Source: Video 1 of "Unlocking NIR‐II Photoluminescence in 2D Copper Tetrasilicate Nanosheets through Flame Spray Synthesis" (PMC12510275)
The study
The authors make near-infrared fluorescent copper tetrasilicate nanosheets by flame-spray pyrolysis and test them as contrast agents for imaging blood vessels of the mouse brain.

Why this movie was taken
It is part of the in vivo test of the nanosheets. An anaesthetised athymic nude mouse has its scalp removed but its skull intact, and the head is filmed from above by widefield epifluorescence. Nanosheets (100 µL, 10 mg/mL) are given intravenously; recording runs during and after injection. Excitation is 808 nm; a short-wave infrared InGaAs camera collects light above 950 nm. Grey level is nanosheet fluorescence; there is no second marker. Single panel, no labels, clock or scale bar. The paper quotes 69 frames per second for such imaging, but the frame interval and playback speed of this file are not stated. The surface coating (DMSA or PEG) and exact composition are also not stated for this file.

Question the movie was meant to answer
Where does the fluorescence appear in the field of view after injection, and how does its pattern change with time?

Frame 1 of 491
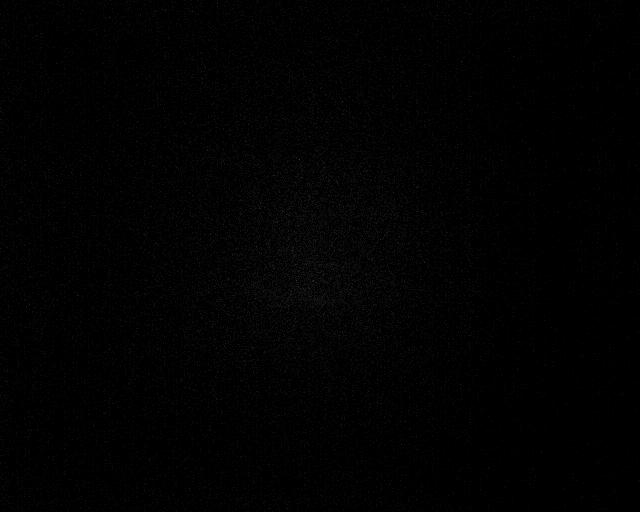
The living system here is the blood circulation of the mouse head, viewed through intact skull. In mice, the internal carotid and vertebral arteries supply the brain; cortical arteries feed dense capillary beds, and surface veins drain into large dural sinuses: the superior sagittal sinus along the midline, meeting the paired transverse sinuses behind the cortex. Skull and meninges carry vessels of their own.

Nanosheets injected intravenously, usually at the tail, must return to the right heart, cross the lungs and leave the left heart before reaching the head. An intact blood–brain barrier should then hold them in the plasma, so their fluorescence would map blood volume rather than neurons or glia. Wide, superficial sinuses should stand out most, because bone and tissue scatter light and blur small or deep vessels. The order of filling could separate arterial inflow from venous drainage, and later changes could reflect mixing, clearance or retention at vessel walls.

At this moment no sinus or branch can be made out by eye, but the faint glow is not even: it is strongest over the rear midline, where the sinuses should meet. That is mostly tissue autofluorescence or leaked excitation light, or else a trace of nanosheets already in the blood. The frame is therefore close to a baseline, not a proven zero, and the injection time is not marked.

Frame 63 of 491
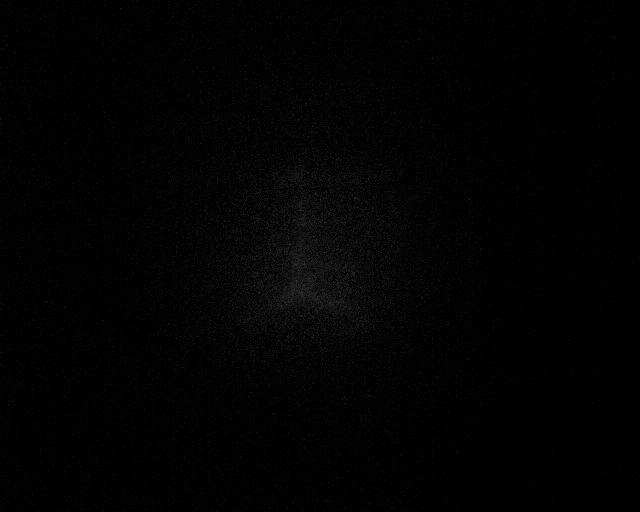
The nanosheets have now reached the head and are draining into its large veins. The diffuse glow over the brain and the confluence both strengthen from about frames 10 to 20, and by frame 32 both are clearly brighter. The midline streak stands out from its surroundings after about frame 31, and by frame 63 it and two diverging arms at its rear end form an inverted Y. This layout fits the superior sagittal sinus splitting into the transverse sinuses at their confluence, with the nose toward the streak's far end. When neighbouring frames are combined, thin side branches already meet the sinus by about frames 41 to 60, so cortical veins are filling too.

A bolus should cross arteries and capillaries before collecting in veins, but at this signal level no such order can be separated, and no artery is resolved. The streak becomes visible near the confluence first and forward later, opposite to the known rearward flow in this sinus. That probably reflects detectability: the sinus widens toward the back as tributaries join, so more labelled blood lies there. The rise is gradual, suggesting a slow injection or a bolus spread out by the heart and lungs.

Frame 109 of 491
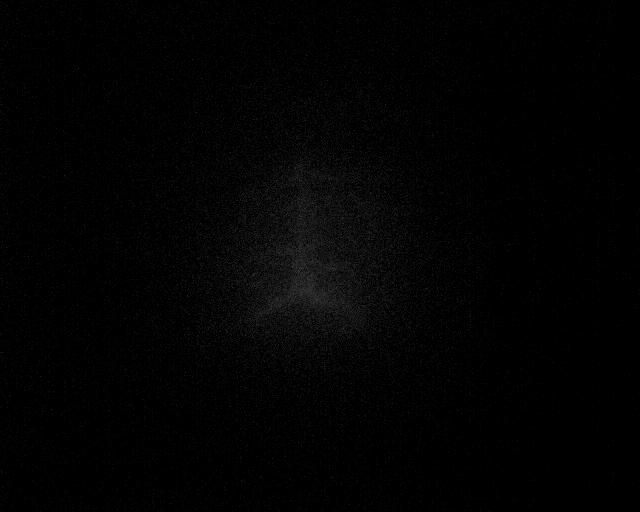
The brain's venous drainage is carrying more nanosheets, and the filling pattern is the same as before. The superior sagittal sinus and both transverse sinuses brighten gradually. By frame 109 the two arms can be followed further outward from the confluence, which remains the brightest point. No edge of labelled blood travels along a sinus, so the longer arms probably reflect rising plasma concentration making thinner or deeper stretches detectable.

A short first pass should peak and then fall. The slow rise so far instead suggests that nanosheets are still entering, that the first pass is broad, or that recirculating blood is adding to them. Retention at vessel walls could also contribute, and intensity alone cannot exclude it.

A crossband at the front of the sagittal sinus and a side streak just ahead of one transverse sinus are weak in single frames, but both hold their place when frames from this interval are combined. They are therefore real vessels, probably veins near the olfactory bulbs and a cortical vein. Capillaries and arteries remain unresolved within the diffuse glow.

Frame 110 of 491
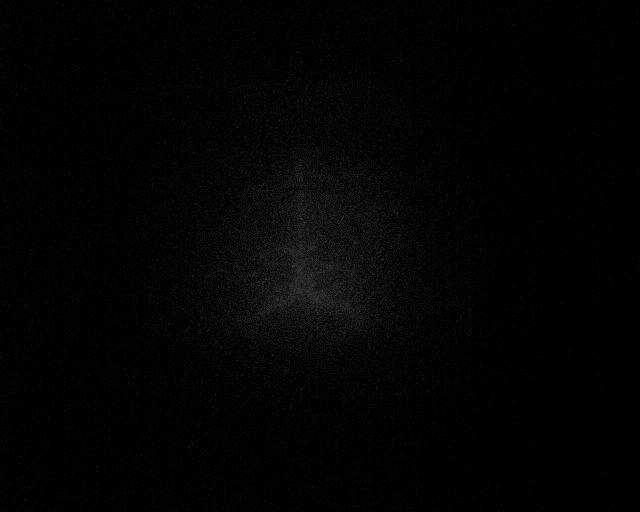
The brain's venous drainage did not visibly change over this single frame. Nanosheet-labelled blood still outlines the superior sagittal sinus, the confluence and both transverse sinuses in the same places, and the small differences in brightness and edge sharpness are no larger than the noise. If the file keeps the quoted 69 frames per second, about 14 ms passed, only a fraction of a heartbeat in an anaesthetised mouse, so plasma concentration would hardly have time to change. This pair of frames therefore cannot separate continued entry, recirculation or wall retention.

The side streak ahead of one transverse sinus and the crossband at the front of the sagittal sinus are both still there at about the same strength as one frame ago, as expected of blood-filled vessels. The better definition of one transverse sinus by eye one frame ago is less evident now, so it should not be read as a real difference in flow between the two sides.

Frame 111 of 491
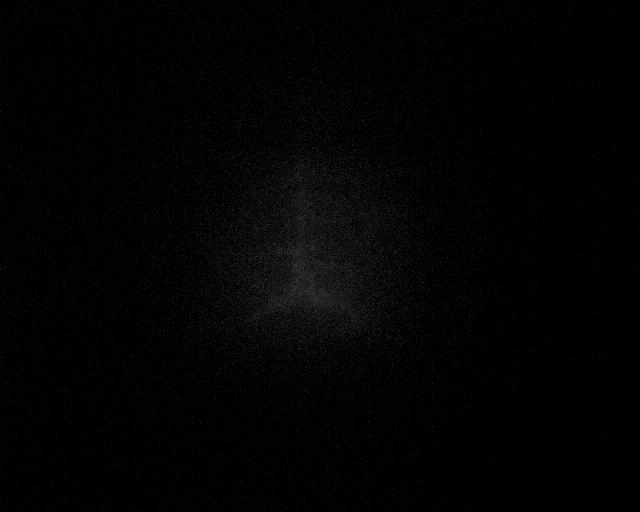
The brain's venous drainage did not visibly change over this one frame. Nanosheet-labelled blood still fills the superior sagittal sinus, the confluence and both transverse sinuses in the same places, with the confluence region brightest. The midline sinus looks slightly more continuous toward the nose, but that difference is within the frame-to-frame noise, so it does not show labelled blood advancing. Real filling would have to persist over many frames.

The side streak ahead of one transverse sinus appears again at about the same position and seems to reach back toward the midline sinus. Its recurrence supports a cortical vein draining there, although no flow is resolved. The crossband at the front of the sagittal sinus is weaker to the eye, but its signal still rises above the noise in the same place, so the vessels near the olfactory bulbs have not emptied. Both transverse sinuses can be followed, giving no evidence of unequal drainage.

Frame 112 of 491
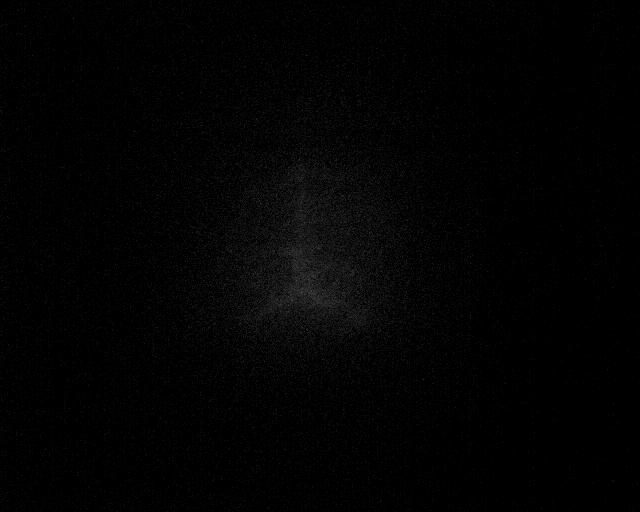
The brain's venous drainage did not visibly change over this frame either. Nanosheet-labelled blood still fills the superior sagittal sinus, the confluence and both transverse sinuses in the same places, with the confluence region brightest. The midline sinus looks patchier toward the nose than one frame ago, so its apparent continuity then was noise rather than filling, and this patchiness is equally no sign of emptying.

The crossband at the front of the sagittal sinus and the side streak ahead of one transverse sinus seem to trade visibility by eye, but their signal strengths are almost the same as one frame ago. Blood-filled veins would not appear and vanish between neighbouring frames. The flicker therefore reflects few detected photons, and both vessels stay filled.

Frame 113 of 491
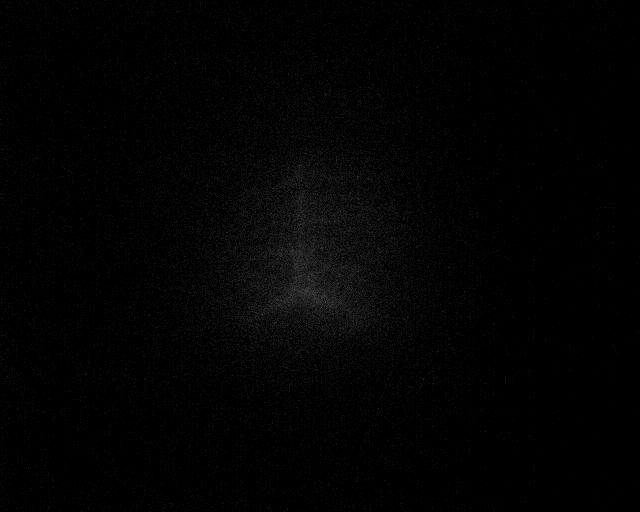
The brain's venous drainage did not visibly change over this frame. Nanosheet-labelled blood still fills the superior sagittal sinus, the confluence and both transverse sinuses in the same places, and their slight differences in sharpness are within the noise. The stable layout shows that these large veins stay filled, but one frame cannot tell whether plasma concentration is still rising.

The midline sinus has a faint local broadening some way ahead of the confluence, at the same position in this frame and the last. Combining the frames up to here shows a side branch entering the sinus there, so a cortical vein probably produces it. The side streak ahead of one transverse sinus and the crossband near the olfactory bulbs blend into the diffuse glow by eye, yet both keep their place and their usual strength in this frame. Neither vessel has emptied.

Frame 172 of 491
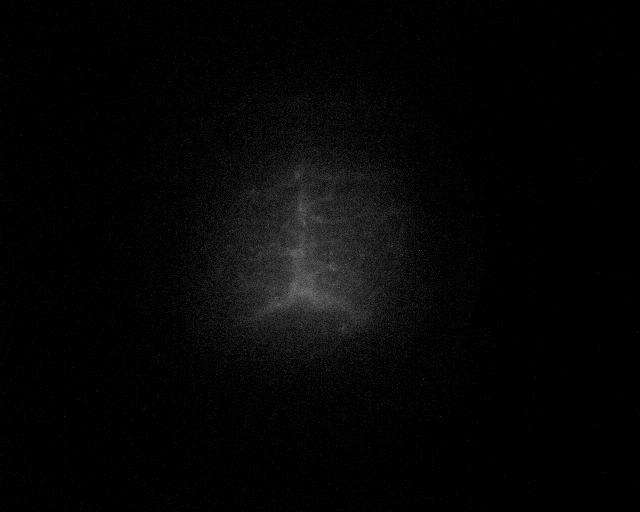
The nanosheet load in the head's blood is still climbing, and veins feeding the midline sinus are now visible in single frames. Signal rises slowly to about frame 120 and then steepens, in the sinuses and the diffuse glow alike. This shared rise fits a growing plasma concentration in large veins and unresolved smaller vessels, and the steepening suggests that the main part of the injected material is arriving. Wall retention alone would not readily explain it.

Short side branches meet the superior sagittal sinus at several levels, clearest at frame 162. The branch at the local broadening ahead of the confluence, the side streak and the front crossband are among them. They were already present more weakly, so they stand out now because more label is in the blood, not because new vessels opened. Flow direction is not yet resolved.

By frame 172, small bright spots lie on the sinus and beside it. Most do not hold their place from frame to frame and exceed what noise gives, so some are probably nanosheet clusters carried in the blood, although none can be followed here.

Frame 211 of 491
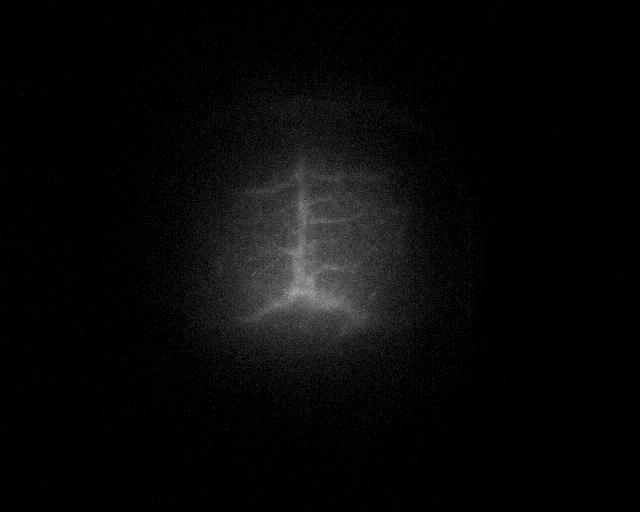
Cortical veins draining into the superior sagittal sinus are now resolved as continuous vessels, because the nanosheet load in the blood keeps rising. The sinuses and the diffuse glow brighten steadily, with no sign of washout. This fits continued arrival or recirculation of nanosheets.

By frame 191 several side branches are traceable, and by frame 211 thin, curved lines join the midline sinus at several levels. The front crossband is now a branch on each side, and the streak ahead of one transverse sinus curves in near the confluence. No sharp front of labelled blood travels along them, but brief local fluctuations in several mid-level and rear branches shift more often toward the sinus than away from it. That is the direction expected of draining cortical veins, and it supports calling them bridging veins. Flow in the sinus itself is not resolved.

Bright spots like those of frame 172 keep appearing for only a frame or a few, so they are better read as nanosheet clusters in moving blood than as fixed vessel segments. More branches show in one hemisphere, but uneven optics or vein depth could explain that.

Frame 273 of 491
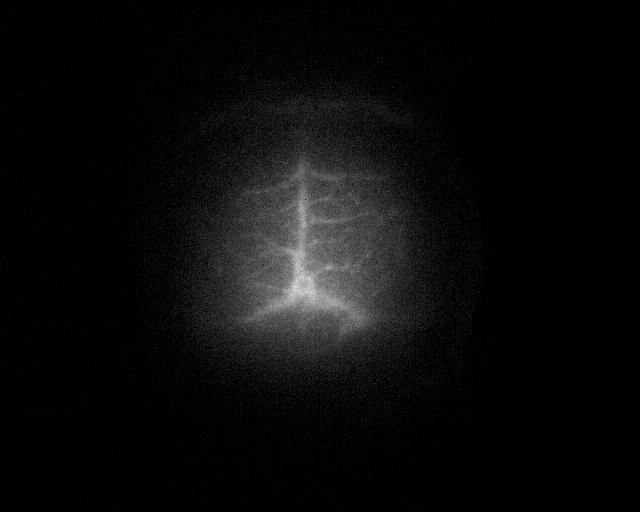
Nanosheets are still accumulating in the head's blood, so finer cortical veins become detectable in both hemispheres. The sinuses and the diffuse glow keep brightening without washout, but the rise is starting to slow. Tributaries now show at several levels on both sides, and a mid-level vein on the previously sparser side is distinct from about frame 242. This supports uneven detectability, rather than absent drainage, as the reason for the earlier asymmetry. The veins keep their courses, and small bright packets within them shift mainly toward the sagittal sinus, confirming drainage toward the midline.

At the confluence, a brighter rim around a slightly dimmer centre recurs, clearest at frame 273. Sinus branches and a joining vein could enclose a small gap there, though scattering prevents a firm reading.

A faint arc well ahead of the sagittal sinus strengthens with the veins, somewhat later than the brain. It is probably perfused tissue at the cut scalp margin, supplied by vessels outside the skull, but scattered fluorescence could also light that edge. Sharp vessels argue against massive leakage, but the diffuse glow cannot exclude slight leakage or wall retention.

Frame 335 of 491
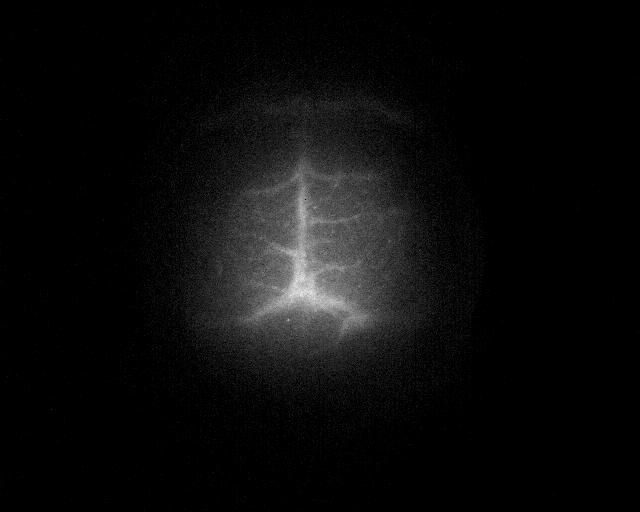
Nanosheets remain in the head's circulation, and their level is now approaching a plateau. The glow over the cortex and the mid-level and rear tributaries are levelling off by frame 335, while the sinuses are still creeping up. Blood that has crossed the cortex reaches the sinuses last, so this order fits transit from tissue to sinus. The tributaries keep their courses, and a backward branch at the outer end of one transverse sinus is better defined, possibly a cerebellar vein or the turn toward the sigmoid sinus.

Single nanosheet clusters can now be followed in the blood. From about frame 299 one leaves the region beside the confluence, crosses the rear cortical vein and runs forward. It slows more than tenfold by about frame 322, turns, and by frame 335 is creeping back. An arteriole leading into a capillary would slow it like this. Around frames 273 to 286 another cluster moves away from the sinus in the other hemisphere, probably in an arteriole.

A point over the cerebellum flickers on at frame 288 and stays put from frame 294, so a cluster has probably lodged in a small vessel. The confluence's dim centre persists.

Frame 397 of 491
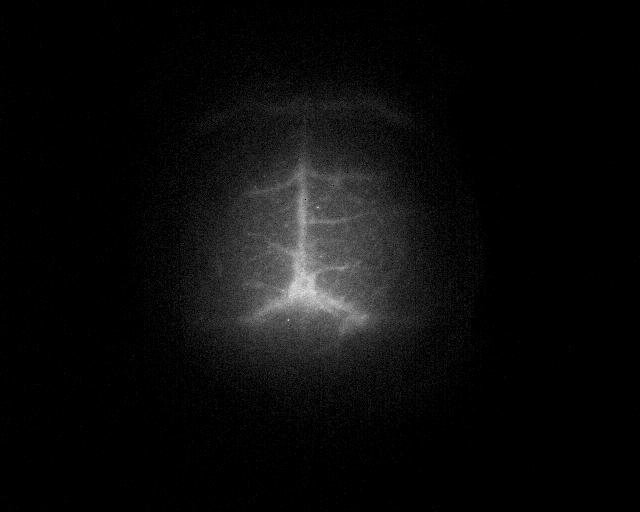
The nanosheet load in the head's blood has stopped rising and is beginning to fall. The glow over the cortex and its tributaries peaks first, around frames 330 to 355, and the sinuses peak around frames 350 to 366; by frame 397 all have dimmed by about a tenth while the veins keep their courses. Tissue turning before the sinuses is what passing blood should do, and dimming excitation would not produce that delay. Mixing through the body's blood could lower the plasma level; in other studies, liver and spleen macrophages also remove nanoparticles.

The cluster that had turned back drifts along a curved path, speeds up several-fold and enters the sagittal sinus region near the confluence by about frame 385, as if passing from capillary to venule to sinus. From frames 368 to 378 another cluster joins the rear cortical vein and is swept into the sinus, showing directly that this vein drains toward the midline.

Other clusters stop. One beside the front half of the sinus drifts in from frame 333 and is fixed from about frame 342. Another nearer the confluence holds from frame 341 to 379; a dimmer point then sits slightly forward of that place from frame 384, probably the same cluster displaced or broken up.

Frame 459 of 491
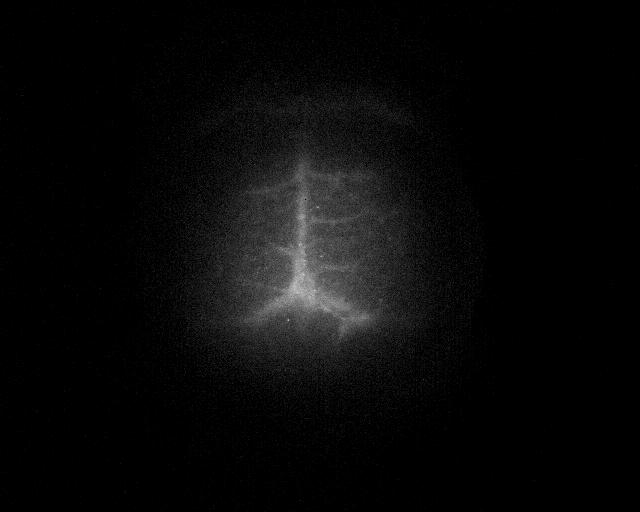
The blood in the head is losing nanosheet signal, so the modest fall seen by frame 397 is now a sustained, fairly even decline. The glow over the cortex and the mid-level and rear tributaries fade ahead of the sinuses: they are about a tenth dimmer now than they were on the way up at the same sinus brightness. Labelled blood is therefore clearing from the tissue before the sinuses that collect it. By frame 459 the finer tributaries are fading toward the detection limit while keeping their courses, and bright packets still move along them toward the sinus, so those veins remain perfused.

Mixing through the body, capture in liver and spleen, or both could lower the plasma level. If the file kept 69 frames per second, these 62 frames would last under a second, favouring mixing over macrophage uptake. No broad tissue patch is left behind, arguing against extensive leakage.

The cerebellar and frontal points stay fixed, and so does the point beside the rear sagittal sinus in its displaced position. A further point settles at the sinus's rear end from about frame 397. Such arrested points probably mark clusters held in small vessels, while another cluster moves outward in one hemisphere around frames 430 to 450, probably in an arteriole.

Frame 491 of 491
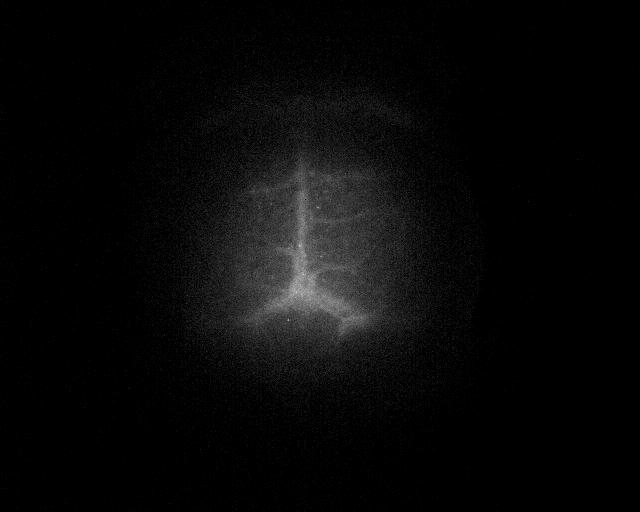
The head's blood is still losing nanosheet signal slowly, but its vessels remain labelled when the recording ends. The sinuses fall to about 70% of their peak and the cortical glow to about 65%, and the front and mid-level tributaries weaken. The rear cortical vein curving into the sagittal sinus just ahead of the confluence stays traceable, so fading toward the detection limit is not uniform among the veins.

With a peak and partial fall visible, a broad first pass is the likeliest course: at 69 frames per second the whole file would span about seven seconds. Without a true clock, mixing and slower clearance cannot be separated. Fading excitation cannot be the whole cause, because tissue faded ahead of the sinuses, and bleaching is unlikely because exfoliated sheets of a related copper silicate did not bleach (PMC7083911).

The arrested points over the cerebellum and beside the sagittal sinus stay bright while the blood signal falls, as clusters lodged in small vessels would. The dark point over the sinus is almost certainly a dead pixel. Clusters are still travelling, one of them outward and backward over one hemisphere around frames 473 to 487. No leakage patch emerges, although slight leakage could hide in the glow.

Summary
Blood reaches the mouse brain through carotid and vertebral arteries, passes through capillaries and drains through cortical veins into the dural sinuses. Nanosheets carried in plasma make this drainage visible through the intact skull. Frame 1 is near baseline, with only a faint glow strongest over the rear midline. The diffuse glow and the confluence strengthen together from about frames 10 to 20, and the superior sagittal and transverse sinuses form an inverted Y by frame 63. Loading steepens from about frame 120, and by frame 211 tributaries are continuous veins joining the midline sinus. The cortical glow and most tributaries run ahead of the sinuses by roughly 12 frames on both rise and fall. The sinuses peak around frames 350 to 366 and end at about 70% of peak. At the quoted 69 frames per second, the peak would come about five seconds into the file and the end at about seven. That suits a broad first pass mixing into the body's blood, but the true clock is unknown. Nanosheet clusters also travel through single vessels, and a few lodge.

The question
Nanosheet fluorescence appears mainly in the brain's venous drainage: the superior sagittal sinus, the confluence, both transverse sinuses and their cortical tributaries, over a diffuse glow probably including unresolved vessels. The movie answers "where" clearly for these large veins (frames 63, 211 and 335), although naming them rests on anatomy. It answers "how the pattern changes" well: near-baseline (frame 1), sinus filling (63), steep loading (120 to 273), peak (about 350 to 366) and decline (397 to 491). No sharp front is seen, but tissue leads sinuses in time, and packets and clusters move along several cortical veins toward the sagittal sinus, most clearly from frames 368 to 378. Arteries are only inferred from clusters moving away from the sinus. Flow within the sinuses stays unresolved. No leakage patch appears, but slight leakage or wall retention cannot be excluded.

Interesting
First, one cluster appears to trace a whole microvascular circuit between frames 299 and 385: it runs forward quickly, slows more than tenfold, turns, creeps back, speeds up and enters the sinus region near the confluence. Arteriole, capillary and venule in series would do this. The path is clear; the vessel types are inferred with fair confidence. Two-photon imaging of the same spot, or many tracked clusters, would test it.

Second, several points stop and stay: over the cerebellum from frame 294, beside the front of the sagittal sinus from about frame 342, and beside its rear part in a slightly shifted position from frame 384. Clusters lodging in small vessels explain this better than detector defects, because the frontal point drifted in first. Whether lodging blocks flow is unknown. A longer recording and histology would show how many are retained.

Third, one transverse sinus has a backward branch at its outer end, clear at frames 335 and 491, with no equally clear partner, and signal around it changes later than in the cortex. The branch is real with fair confidence; its identity (cerebellar vein or sigmoid turn) and any drainage asymmetry are uncertain. Angiography by MRI or micro-CT, or refilming with the head tilted, could test this.

